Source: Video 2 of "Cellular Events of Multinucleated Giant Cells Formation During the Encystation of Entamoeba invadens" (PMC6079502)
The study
The authors starve the reptile parasite Entamoeba invadens (strain IP-1) in a low-nutrient, glucose-free medium at 25°C so that it forms cysts. They use microscopy to study rare multinucleated giant cells (MGC) that appear in these cultures beside ordinary trophozoites and cysts.

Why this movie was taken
It is part of the basic description of live MGC of different sizes. Cell clumps were dispersed with galactose and the culture diluted for imaging on an inverted light microscope. The images are greyscale transmitted light, with no fluorescent marker apparent. The first and last frames differ greatly in magnification, so the file probably joins several clips; the related figure uses MGC from 36, 48 and 72 h of encystation, but matching clips to these ages is unsure. A clock is printed (00:00 min in the first frame, 08:49 min in the last), and may restart between clips. The first frame has a 20 µm scale bar; the last shows none.

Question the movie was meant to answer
How do giant cells of different sizes behave when they are close to or touching one another, and over what time?

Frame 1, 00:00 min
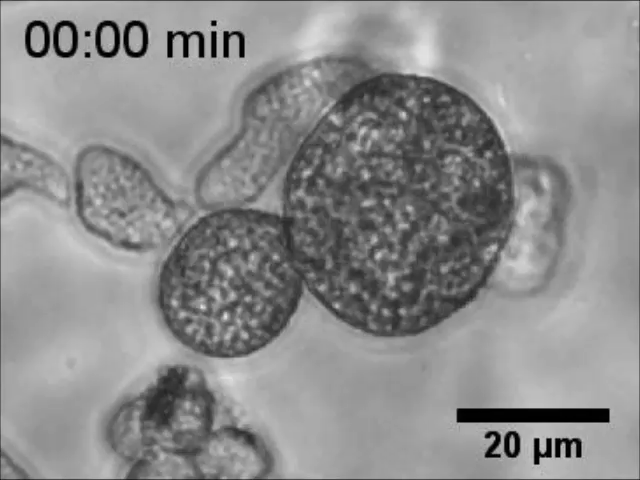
Starved *Entamoeba invadens* normally shifts from crawling, feeding trophozoite to dormant cyst: cells aggregate through galactose-sensitive surface lectins, round up, build a chitin wall and, in the usual cyst, end with four nuclei. A few cells in these cultures instead become multinucleated giant cells. The movie probes what such giants do when they meet: stay separate, adhere, fuse or engulf one another.

Here two spherical cells, probably giants, press together, one roughly 30–34 µm across and the other about 19 µm. Each keeps a complete outline, with two dark borders at the contact, so they are touching or adhering and nothing yet shows shared cytoplasm. Their rounded form suggests high cortical tension and little crawling. Their cytoplasm is denser and more granular than their neighbours', probably from thickness plus packed vesicles and stores; nuclei cannot be counted without a label.

Around them, paler, elongated cells have the irregular shape of motile trophozoites. One tapers to a small protrusion that reaches the smaller sphere, and another lies along the larger one, partly overlapped by it. A cluster of small, rounded cells nearby is probably a leftover aggregate, perhaps encysting, although walls cannot be confirmed. A single frame cannot tell whether any contact is new or lasting.

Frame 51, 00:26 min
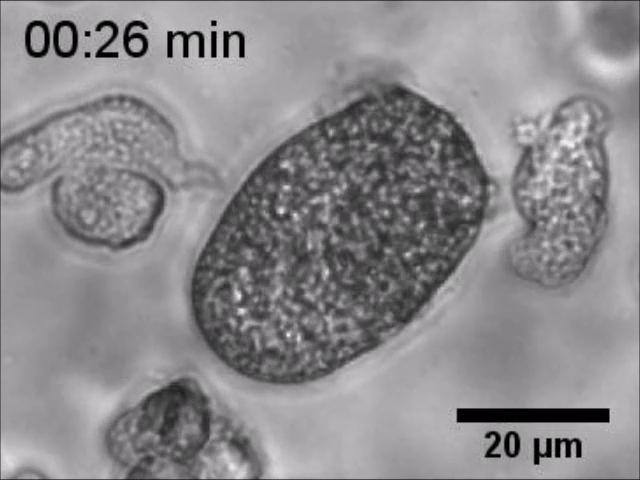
The two giants have fused into one cell. Until 00:23 each kept its own border, while the smaller became slightly drawn out toward the contact. At 00:24 the notch between them begins to fill and, within about half a second, the boundary goes. By 00:26 a single smooth ellipsoid, about 44 by 28 µm, encloses continuous granular cytoplasm. Its estimated volume is close to the two spheres combined, and no inner outline remains, which favours coalescence over engulfment or overlap.

The slow step is evidently the contact; the opening takes under a second and the reshaping about two. Probably the two membranes joined at a small pore, which widened abruptly as cortical tension pulled the shared surface toward a sphere. The former smaller end broadens as the larger end narrows and pulls in, so cytoplasm redistributes along the joined cell. It is still elongated, through unfinished rounding or a new polarity. Fusion would pool nuclei, although none can be counted here.

The neighbouring trophozoites do not join. One crawls out from beside the larger giant, trailing a thin tail, and another separates on the opposite side, where a small nub on the giant may be a leftover adhesion. Contact alone is therefore not enough for fusion.

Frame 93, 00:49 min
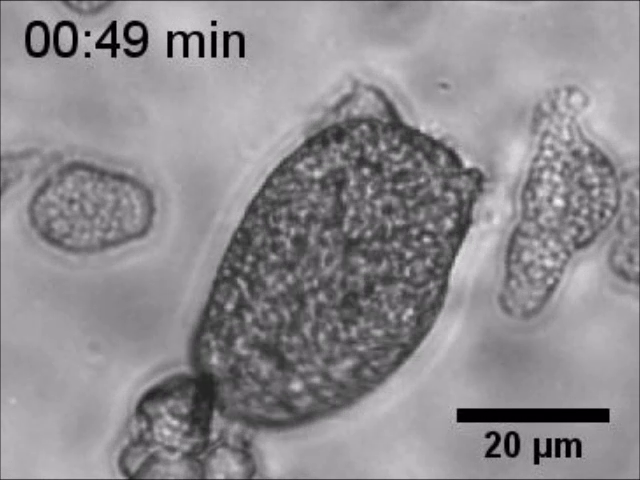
The fused giant does not settle into a sphere; it polarises and crawls toward the small-cell cluster. Its leading end advances about 5 µm in 23 seconds while its opposite end retreats by a similar distance and the cluster stays put. A smooth, granule-poor rim lines the leading end from about 00:34, as expected where actin-rich cortex yields to cytoplasm pushed forward by contraction. The trailing end gathers a thin, peaked fold, probably a uroid, perhaps including surplus membrane from fusion.

After meeting the cluster, the giant stretches to nearly 50 µm, then between 00:45 and 00:49 its straight flank bulges out beside the contact and the cell shortens. Streaked granules suggest cytoplasm streaming into this bulge. The clustered cells keep their outlines, so this is contact without fusion so far.

The elongation is therefore not simply unfinished rounding: a freshly fused giant can move, in line with reports that these giants are highly motile (PMC10543420). The nub persists, while nearby trophozoites crawl and reshape independently.

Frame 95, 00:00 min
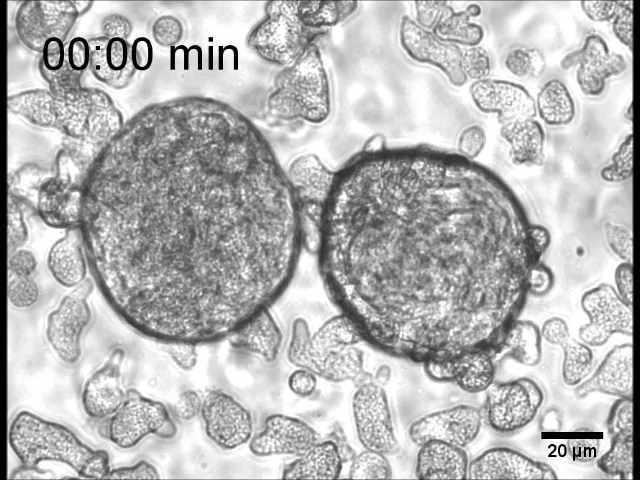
A different, much larger pair of giants now appears, so this is a new starting point and not growth of the fused cell, which last stayed distinct from the small-cell cluster it touched. These giants are roughly 75 and 69 µm across, against about 45 by 30 µm for the earlier fusion product. If near-spherical, each holds about eight to ten times its volume, as repeated fusion could produce, although growth or engulfment could contribute.

The giants are not fused: each keeps a complete border, and a gap of about 7 µm separates them, occupied by small cells that may bridge or obstruct their contact. Other small cells crowd both surfaces while keeping their own outlines, consistent with adhesion, though some may simply lie above or below. The second giant has a darker rim and curved internal streaks, perhaps a taller edge, cortical folds or streaming cytoplasm; a cyst wall cannot be inferred. Many surrounding cells retain irregular trophozoite shapes, so giants coexist with amoebae that have not rounded up.

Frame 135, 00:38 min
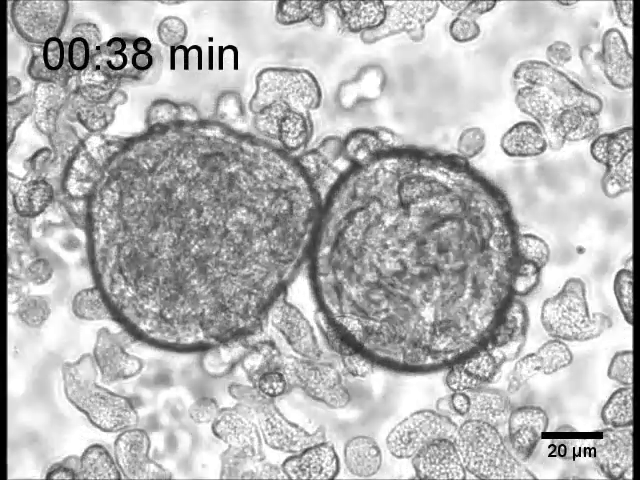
The two giants come into contact abruptly at about 00:16, then stay unfused through 00:38. A small amoeba stretched across the gap touches both giants at first. The gap shrinks only from about 7 to 5.5 µm by 00:15, then closes within a second. Both giants contribute: the larger bulges toward its partner and shortens in its other axis by 00:38, while the smaller shifts bodily by about 3 µm. Such a snap suggests stored tension released at once, perhaps by cortical contraction or adhesion zipping shut. The bridging amoeba could also have held the giants apart or pulled them together; the frames do not separate these.

After the snap the amoeba sits beside the junction with its outline intact, so it did not prevent contact for long. Two dark borders still meet there, and neither giant's contents mix with the other's. About 22 seconds of touching is therefore not sufficient for fusion here.

The smaller giant loses its angular corners and becomes rounder, while its curved streaks keep rearranging, supporting streaming or shifting folds over a fixed wall. A hooked outline near its edge may be an overlying amoeba or an internal fold.

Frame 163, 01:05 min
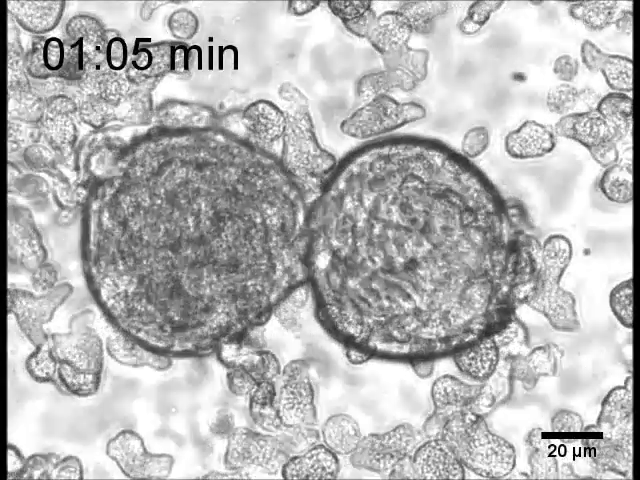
The giants stay adhered but do not merge, now about 49 seconds after first touching, so a lasting contact still has not opened a visible fusion pore. The larger giant tapers toward its partner into a blunt cone, most clearly by 01:05, as if adhesion anchors that patch while the rest of its cortex pulls round. The borders at the junction look paler and harder to separate than at 00:38, which could mean closer apposition or only tilt and focus; the contents remain distinct.

Both interiors keep moving. The smaller giant's streaks regroup into a swirl, and faint streaks appear in the larger one toward the contact around 00:47–00:52, consistent with streaming or shifting folds.

The small amoebae keep crawling independently. One reaches the larger giant around 00:47 and spreads along its edge, still outlined, while another joins small cells nearby. Several leave the smaller giant's upper rim. Their attachment is therefore changeable, and none visibly fuses with a giant or is engulfed.

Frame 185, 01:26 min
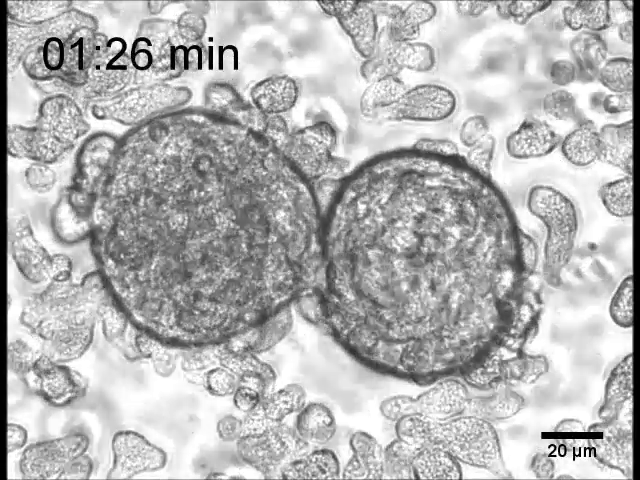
The two giants remain adhered but separate, and the pair now pivots as a unit. Until about 01:18 they barely move. Between about 01:19 and 01:22 the smaller giant jerks some 4 µm to one side while the larger shifts about 1–2 µm the other way; by 01:26 the pair is tilted by roughly 6°. Nearby unattached cells keep their places, so this is not stage drift. The junction holds throughout, suggesting that adhesion transmits force between the cells. Their own contractions, or tugging by attached amoebae, could supply it; so sudden a movement could also be a tether giving way.

Contact has now lasted about 70 seconds without visible fusion: a dark border still divides the cells, and neither size changes enough to suggest cytoplasm passing across.

The smaller giant's oblique streaks sharpen, then give way to a concentric pattern as it shifts, consistent with circulating cytoplasm or cortical folds. The larger cell loses some of its taper. Small ring-shaped bodies now seen over it could be vacuoles, nuclei or overlying cells. Clear, rounded lobes on its far edge are probably attached amoebae, although blebs are possible.

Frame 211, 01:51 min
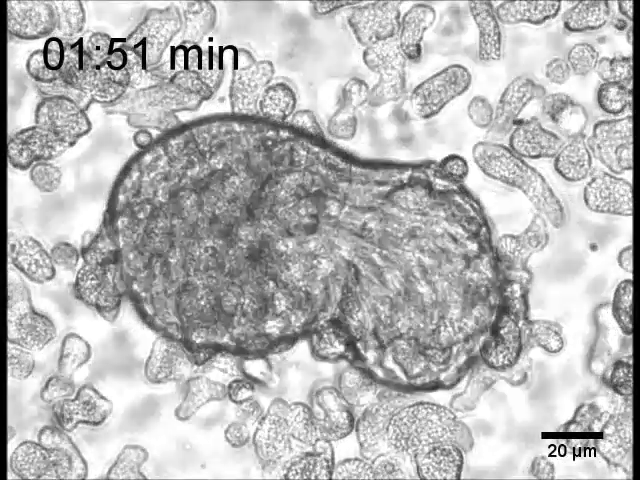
The two giants fuse abruptly between 01:49 and 01:50, after just over 90 seconds of adhesion. Until 01:49 each keeps its border while the larger stretches and rounds up again. Within about a second one outline runs unbroken across one side of the junction, and by 01:51 granular cytoplasm is continuous through a neck tens of micrometres wide. The opposite side keeps a notch, with a dark line running inward that may be the last of the partition or a fold, so the opening is probably lopsided.

As in the smaller pair, contact is slow and opening is abrupt, which suggests that forming the first pore is the limiting step and cortical tension then widens it. The joined cell has already shortened by more than 10 µm as both far ends pull inward. Streaks fan across the former smaller giant from the neck, evidence of cytoplasmic flow. Higher pressure in the smaller cell could drive it toward the larger, but direction is not resolved.

The attached amoebae keep their own outlines.

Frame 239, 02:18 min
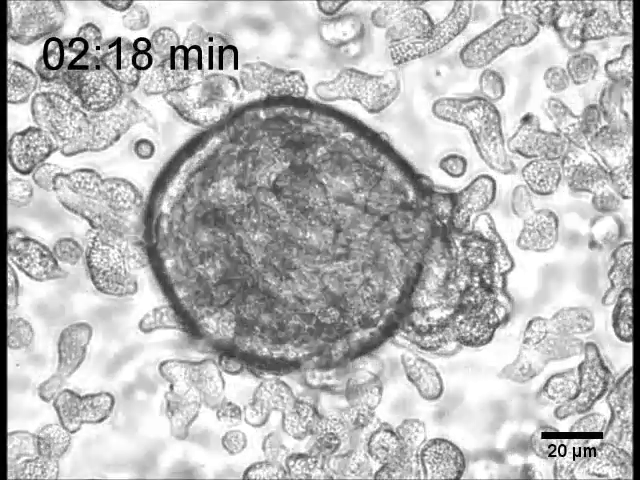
The smaller giant empties into the larger, settling the flow direction I left open. From 01:51 to 02:13 its lobe shrinks and its edge wrinkles while the larger lobe swells from about 76 to nearly 90 µm, with streaks converging on the neck. By 02:18 one near-sphere, about 92 by 88 µm, has a dark border across the former neck. Two spheres of 75 and 69 µm would combine into one of about 91 µm, so nearly all the contents probably transferred.

Higher pressure in the more curved smaller cell, perhaps with cortical contraction, could drive this. Opening took about a second, but the transfer takes nearly half a minute.

A crumpled mass remains beside the sphere, with a pale granular wedge between them that may be the last of the smaller giant's lobe. Merging two spheres into one leaves roughly 20% surplus surface, so the mass may be collapsed membrane with some cytoplasm, plus amoebae drawn together as their support shrank. Whether it is still connected is unclear.

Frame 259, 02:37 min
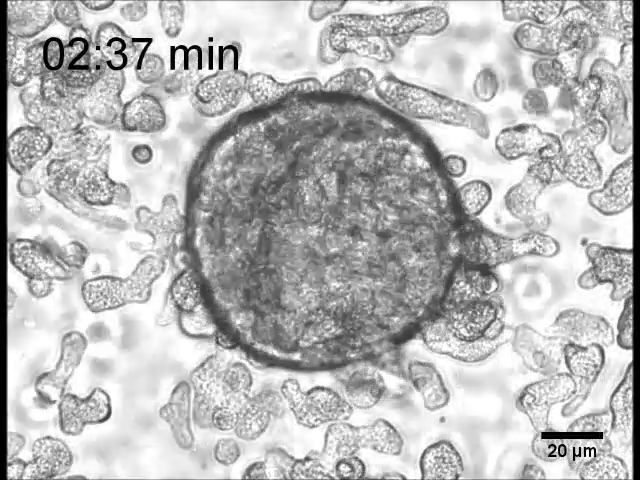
The fused giant finishes rounding while its whole body moves about 11 µm toward the place its partner occupied, fastest in the first few seconds. It keeps its size, now about 89 by 90 µm, so this is relocation with no measurable further filling. The pointed, flat-sided profile facing the crumpled mass smooths into an even curve by 02:37, as expected of a tense cortex relaxing after fusion. The pale wedge between giant and mass shrinks away by about 02:29 as the giant advances over it; it may be the last of the partner's lobe drawn in, too small to change the giant's diameter noticeably. The mass's far edge stays nearly still as the giant closes on it, suggesting a remaining attachment drew the giant in, although momentary contraction or crawling could do the same.

The mass itself comes apart into separately outlined amoebae, and one extends a long protrusion away from the giant from about 02:31. I should therefore shift my earlier reading toward mainly gathered amoebae, with collapsed membrane a smaller part at most. Where the surplus membrane went is not visible; folding or internalisation is possible.

Inside, swirls form and fade into a more uniform mottling, suggesting that the pooled cytoplasm is still mixing. No amoeba visibly fuses.

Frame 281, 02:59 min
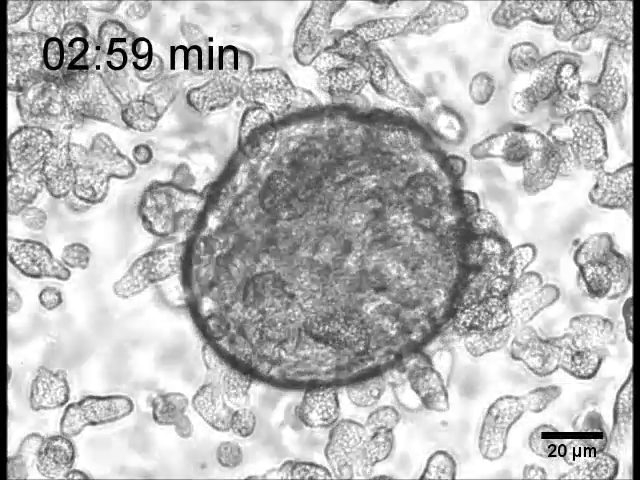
The fused giant does not hold its sphere: it deforms and shifts again, so its cortex stays active, or neighbours are still pulling on it. By about 02:48 its body has moved roughly 4–5 µm away from the amoebae along its upper rim. Its upper left flank flattens while the lower left bulges, a skew that lasts to 02:59. Uneven cortical contraction pushing cytoplasm sideways would explain this; width rises only slightly, so no further filling is evident.

Round outlines about 13 µm across become clear over the giant from 02:44–02:48, and one stays almost fixed in the dish through 02:59. They could be large vacuoles, engulfed cells or amoebae above or below; no entry is seen.

One rounded amoeba climbs the left edge, is joined by a narrow dark neck around 02:44–02:48, then spreads into broader contact without fusing. The mass opposite regains a crinkled, poorly outlined core, so I discounted residual membrane too strongly.

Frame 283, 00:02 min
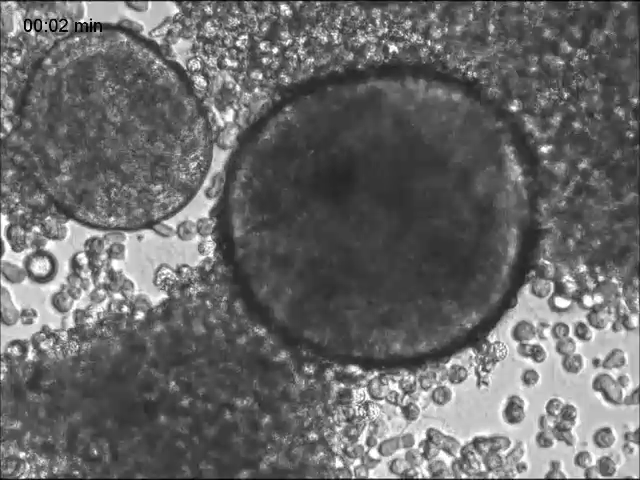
A third pair of giants now appears in another culture area, so the clock restarts and the fate of the 90 µm fusion product is not shown. With no scale bar, I can only size the giants against the small round cells: if those are about 13–15 µm, the giants are roughly 250 and 160 µm across. If both are near-spherical, the larger holds about four times its partner's volume and perhaps twenty times that of the last fused giant. Many rounds of fusion could build such a cell, although flattening would lower these figures.

The giants are separate: each has a complete border, and a narrow gap holding small cells divides them. Dense aggregates press against both, yet their cells remain individual, so crowding alone does not force fusion. Most free cells are rounder than in the previous clip, consistent with more advanced encystation, but walls cannot be confirmed. The larger giant's near-opaque cytoplasm probably reflects its thickness and granule content.

Neither giant visibly moves over these two seconds.

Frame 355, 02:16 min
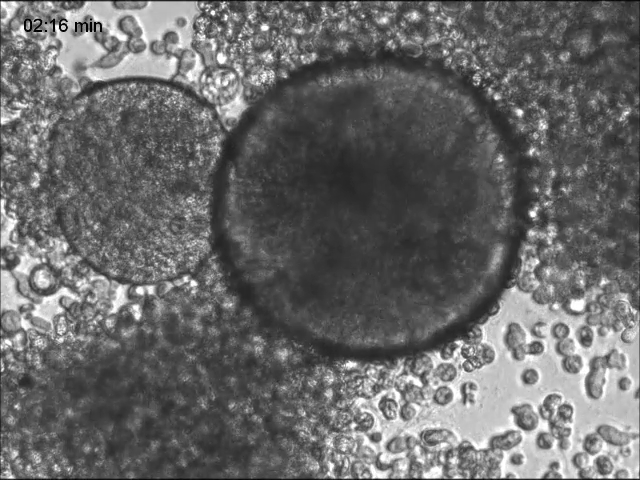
The giants meet between about 00:24 and 00:46, then adhere over a growing area without fusing. The larger giant's dark border still separates their contents at 02:16, after at least 90 seconds of contact, about the wait that preceded fusion in the previous pair.

The contact grows from a point to a front roughly 100 µm long, using my small-cell scale, and the small cells in the gap no longer separate the giants there. The smaller giant moves slowly until about 01:09, then slides some 25 µm along its partner by 01:54 and slows, while the larger shifts only several micrometres and free cells stay put. Adhesion therefore permits sliding; contraction, spreading adhesion or pulling by the aggregate could drive it.

The smaller giant's side flattens, then turns concave around the larger. This suggests the larger is stiffer or more pressurised, opposite to the simple curvature argument I used earlier, unless the cells overlap in depth.

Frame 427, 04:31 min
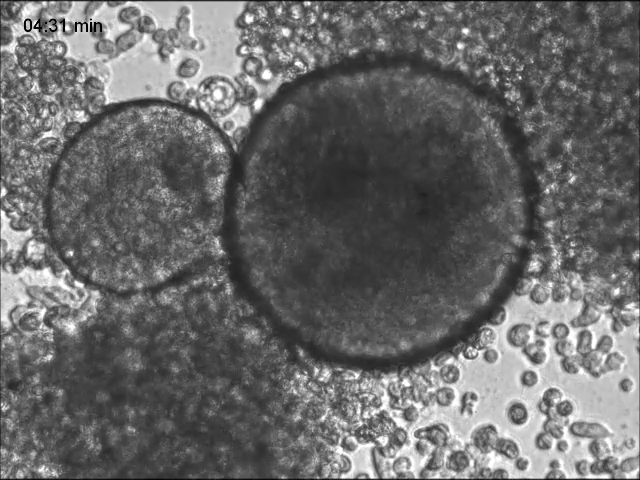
The giants stay adhered without fusing. Contact has now lasted at least 3 min 45 s, more than twice the previous pair's wait, and the larger giant's dark border still divides them. The delay before fusion is therefore not fixed, which fits a rare, local event such as pore opening as the limiting step; curved, sliding membranes or trapped small cells might hinder it.

The smaller giant slides roughly 20 µm along its partner by about 03:23, then drifts partly back. Its flank beside the lower aggregate straightens and dents near the junction by 04:08, and its outer rim sharpens. It also widens as the larger giant shifts several micrometres away, so adhesion holds under changing tension. The upper aggregate withdraws from the gap meanwhile, suggesting collective contraction that may help tug on the giants.

A dark patch gathers near the smaller giant's contact side from about 03:23 and is compact by 04:31. It could be concentrated granules, an internal body or overlying cells; nothing shows transfer between giants.

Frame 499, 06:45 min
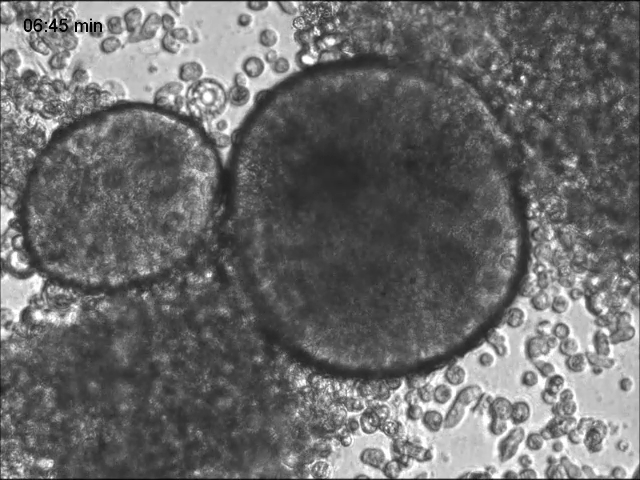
The giants have now touched for about 6 minutes without fusing, and their contact is peeling back instead of spreading. The smaller giant's flank, still wrapped around its partner at 04:31, straightens by about 05:16 and bulges outward by 05:38. By 06:45 the junction is roughly half as long, with small cells filling the cleft below. The smaller giant's far edge moves about 20 µm away from its partner as it lengthens into a tilted oval, with little change in overall size. Cell–cell contact reflects adhesion balanced against cortical tension, so the smaller cell has probably tightened or lost adhesion, although tugging by aggregates could contribute. The earlier concavity was therefore reversible and is weak evidence that the larger giant is inherently stiffer.

The larger giant also reshapes, its flank flattening against the retreating upper aggregate from about 05:38.

The smaller giant's dark patch travels with it, then blurs by 06:45; a second, compact one appears near 05:16 and fades. Both suggest drifting granules or internal bodies, though cells above or below remain possible.

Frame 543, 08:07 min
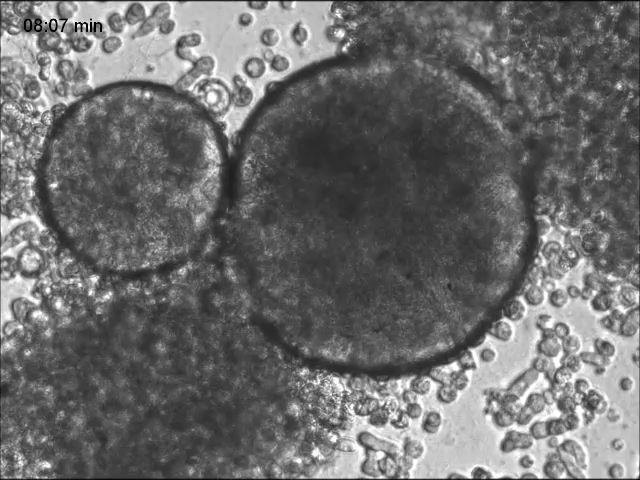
The smaller giant rounds up without letting go of its partner. Still a tilted oval at 06:58, it becomes a near-circle about 160 µm across by 07:39, then largely holds that shape. Its far edge draws in by roughly 12 µm while its body moves about 15 µm away from the lower aggregate, with little change in overall size, so this is reshaping without evident transfer of contents. Rounding with a short remaining contact supports cortical tension outweighing adhesion, although release from the aggregate's pull could also allow it. The inward-moving far edge argues against a steady separation.

The larger giant also regains a rounder upper flank, where the neighbouring aggregate now partly obscures its border.

A dark partition persists after at least 7 min 20 s of contact, so prolonged adhesion still does not ensure fusion. Inside the smaller giant, a paler crescent clears beside the contact from about 07:26 as the dark patch lies just behind it. Shifting granules or cortical cytoplasm could explain this; no pore is visible.

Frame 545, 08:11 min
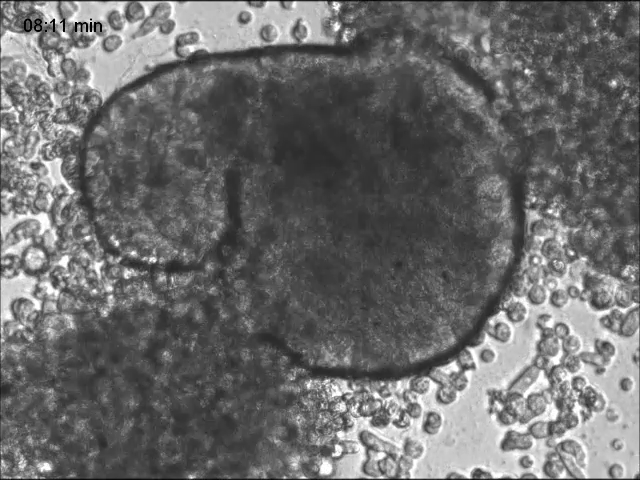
The two largest giants finally fuse, after at least 7 min 20 s of adhesion, and again the opening takes only seconds. By 08:09 one outline bridges the upper cleft while most of the dark partition still stands, faint at its upper end. By 08:11 that part is gone, leaving an opening roughly 100 µm wide, by my small-cell scale, and a 65 µm remnant below. The partition therefore clears from one edge, probably because a pore formed near the upper rim and tension in the joined cortex pulled it open.

The far edge of the smaller giant moves inward by nearly 40 µm, mostly in the last two seconds, against about 10 µm for the larger. Small cells trail after it, suggesting they are attached. Dark cytoplasm is now continuous through the opening, but net transfer is not yet resolved.

Fusion followed shrinking contact and rounding, so my hint of detachment was misleading: broad contact is not required, and tension may even favour opening.

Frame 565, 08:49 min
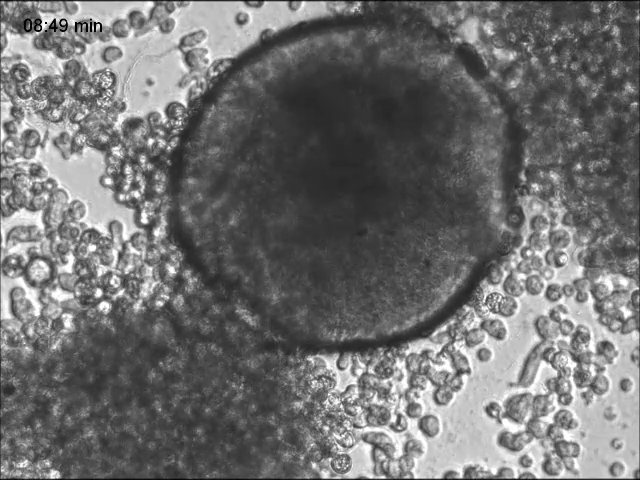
The fused giant now rounds into a single near-sphere, completing in about half a minute a union that took over seven minutes of contact to begin. The partition remnant shrinks to a stub against the lower cleft by 08:17 and is gone by 08:30, as the notch there fills. The former smaller giant's far edge retracts about 75 µm, nearly 60 µm of it before 08:24, then slows, as expected when cortical tension relaxes against viscous cytoplasm. The final cell, roughly 285 by 270 µm on my small-cell scale, fits pooling of both volumes without obvious loss.

The paler lobe darkens as it merges, through thickening, mixing or both, though a dark core remains. Small cells bunch along the retracting edge but keep their outlines, supporting gathered amoebae as a main part of the earlier crumpled mass.

All three giant pairs fused. Waiting varied from at least 23 seconds to over seven minutes, while opening took seconds or less, suggesting pore formation is limiting; three pairs cannot establish a size rule.

